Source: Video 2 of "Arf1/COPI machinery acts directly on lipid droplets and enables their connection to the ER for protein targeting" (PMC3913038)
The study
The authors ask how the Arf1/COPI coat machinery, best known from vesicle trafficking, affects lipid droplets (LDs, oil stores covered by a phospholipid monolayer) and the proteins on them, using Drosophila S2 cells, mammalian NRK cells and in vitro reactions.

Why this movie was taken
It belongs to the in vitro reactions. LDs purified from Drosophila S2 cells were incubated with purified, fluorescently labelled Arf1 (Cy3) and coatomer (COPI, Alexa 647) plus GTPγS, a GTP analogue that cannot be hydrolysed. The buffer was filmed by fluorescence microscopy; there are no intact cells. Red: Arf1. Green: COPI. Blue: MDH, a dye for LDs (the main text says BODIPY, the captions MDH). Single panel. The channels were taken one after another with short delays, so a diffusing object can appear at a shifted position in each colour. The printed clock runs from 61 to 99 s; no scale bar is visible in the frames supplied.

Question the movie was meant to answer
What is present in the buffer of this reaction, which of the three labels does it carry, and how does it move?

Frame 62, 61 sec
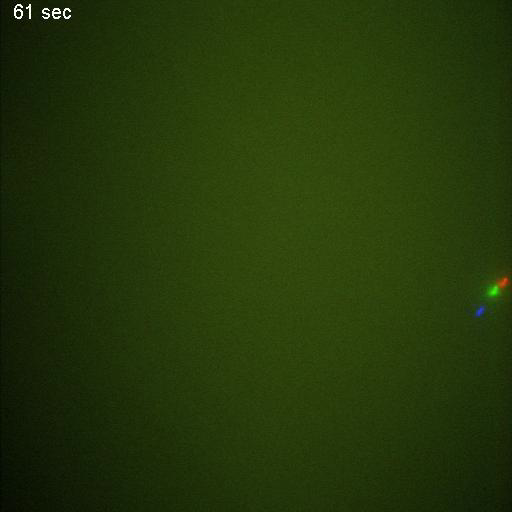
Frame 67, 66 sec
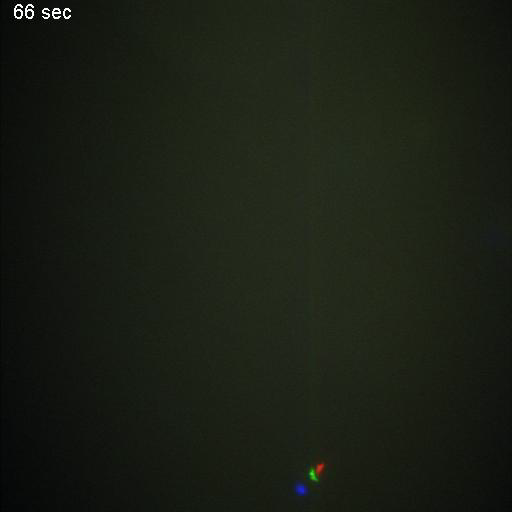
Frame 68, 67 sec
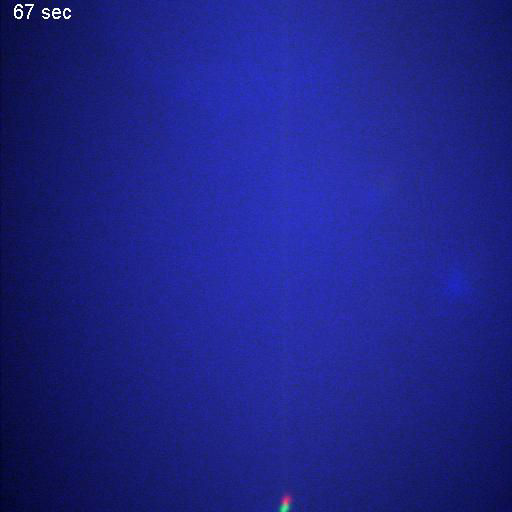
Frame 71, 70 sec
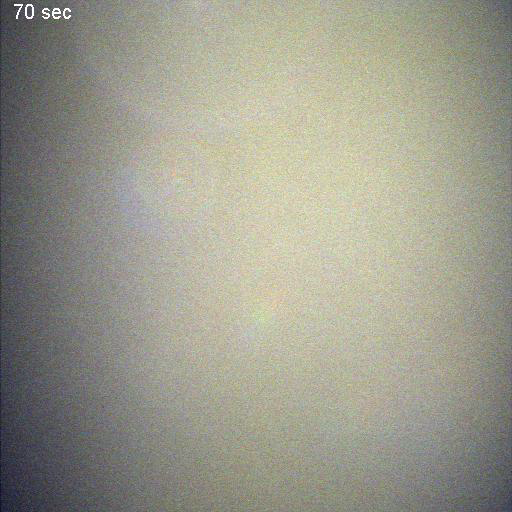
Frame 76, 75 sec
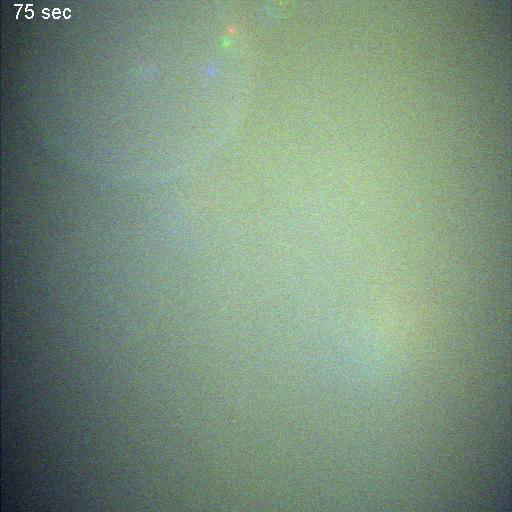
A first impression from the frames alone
Almost every oil particle that can be scored carries both Arf1 and COPI; no clear bare-oil population. Seen: particles that enter fully and can be followed show Arf1, COPI and dye in exposure order, including dim smears and large rings. Apparent dye-only objects (at 67 and 84 s, and the edge smears at 86 to 87 s) acquire coat signals once fully in the field or at higher display gain. Inference: a purified droplet preparation simply mixed with coat might be expected to leave some small droplets bare, so near-complete coating suggests either very efficient coating of small droplets or that coating generates the free particles. Spillover and carry-over of coated droplets from the preparation are not excluded.

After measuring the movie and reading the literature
Trackable oil particles nearly all carry both coat proteins
In this test-tube reaction at least 25 of 27 oil-dye tracks clearly carried both coat proteins Arf1 and COPI and no track was clearly bare, but without a no-coat control the movie cannot show whether the coat made these particles or simply bound droplets already there.

What cannot be tested comes first. No single-label, no-coat or no-nucleotide reaction was filmed, and only display-scaled colour is available. The movie can therefore show which labels trackable particles carry, not why.

That observation holds. I followed particles in the oil-dye channel alone, so a bare droplet would be followed as readily as a coated one, then looked for coat where the exposure delay predicts. All 27 dye tracks scored positive for Arf1 and COPI, in 96% of frames, against 4% at the same places in other frames. One of these tracks is probably a halo beside a bright particle and one (frames 10-16) is borderline, leaving 25 clear tracks and none clearly bare. Fourteen of the 27 begin in the first minute, which the first reader did not see. Bare particles could still be about 12% of trackable ones, 17% if the borderline track is counted as bare, and dim or brief ones are not limited at all. The borderline particle shows COPI above control in three frames but Arf1 clearly in only one. A few brief dye-only detections remain unresolved. Exceptions in the reverse direction lack dye rather than coat.

Coating is uneven. Some pairs in the same frame differ about threefold in dye per COPI, stably over frames, which dye spillover alone would not give if the display is linear. The overall spread is less secure, since the dye channel is dimmer and several pairs vary widely. Cy3 spill into the COPI channel is not excluded.

Does near-complete coating mean that coating made the particles? This film cannot say. Fig 4B shows coat on purified parent droplets, including small ones, though some small ones look faint or unlabelled. Electron micrographs show some small round bodies before coat acts. Carried-over droplets would thus be coated too, which I judge likeliest (60%). In favour of budding, the same micrographs show abundant coated particles only with coat and GTPgammaS. Two of four particles measured for shape are often elongated and change axis, perhaps clusters; one lies along the flow in its first frames. Movement is mainly a shared stream, so the captioned diffusion explains only part of the colour shifts. Random motion looks small for 65 nm spheres, but pixel size is unknown.

The paper already reports triple labelling (Fig 4D, Video 2 caption). I found no coated fraction there. The nearest other paper opened, PMC4517886, defines nanodroplets by carrying both markers, a criterion carried-over coated droplets would also meet. What is added is a count in one movie: sound, expected and of modest interest.

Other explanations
1. Most scored particles are single COPI-budded nano-droplets (authors' reading), 20%. For: EM and GTP dependence. Against: no parent or budding event seen in this movie; motion left after removing flow is about 5-7 px/s, where a 65 nm sphere should give 34, 23, 14 or 9 px/s at 0.107, 0.16, 0.267 or 0.4 um per pixel. Pixel size is not given, and at 0.4 um the gap is small. The loosely gated check gave SD 5-7 px but set aside 12 of 102 steps more than 30 px from the mean (5/43, 5/36, 2/23), mostly probable swaps between particles.
2. Spillover makes the coat signals, 5%. Against: some pairs have stable ~3-fold dye/COPI differences (T3-T7 -1.76 +/- 0.15; T15-T16 1.65 +/- 0.21; T11-T16 1.19 +/- 0.08), so dye spill alone fails if display is linear. Cy3 spill into the COPI channel is not excluded and would weaken the COPI half of the claim. No single-label control exists.
3. Coat-rich, dye-poor particles (T16, T18, T27; weak dye in T24, T26, T28) are protein aggregates or coated membrane contaminants: 10% as main population, plausible for these few.
4. A bare population exists but is dim, brief or hidden by rescaling: 5% as the main fault. Among trackable particles it is limited to about 12-17%; below detection it is untested.

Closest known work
Nearest opened outside the source: PMC4517886 (The Energy of COPI for Budding Membranes, 2015). Same: Arf1-Cy3 and coatomer-Alexa 647 spots colocalise with shifts from laser-switch delay; nanodroplets are identified as 'tiny particles having both markers' (oil dye and COPI). Different: artificial triolein interface, no cell droplets, and single-marker particles are left out by definition.
PMC3913038 (opened, source): same particles and labels. Left as new: only a count of the coated fraction in this one movie, plus coat-poor and dye-poor exceptions.
PMC4232254 (opened): ARFGAP1 on droplets in cells; different question.
PMC3746913 (Thiam 2013, original COPI 60-nm droplet budding): could not be opened; it may contain similar counts.

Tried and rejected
- Scoring colours by eye: rejected, each channel is rescaled per frame.
- Joint three-colour linking could favour triples; repeated with each colour alone and time-shifted controls.
- T4 as a clean bare droplet: weakened, not fully removed, by alignment to its neighbour.
- Unassigned dye-only detections as bare oil: most lie at edges, ring rims or beside bright spots; a few unresolved.
- Dye-ratio spread as strong proof of mixed particles: reduced, because dye noise and focus widen it.
- Elongation as general: rejected, clear in 2 of 4 particles; round T3 also reaches 1.6-1.7 in a few frames.
- Absolute sizing from motion: not firm, pixel size not found.
- Thiam 2013: not available. No tool calls remain for further tests.

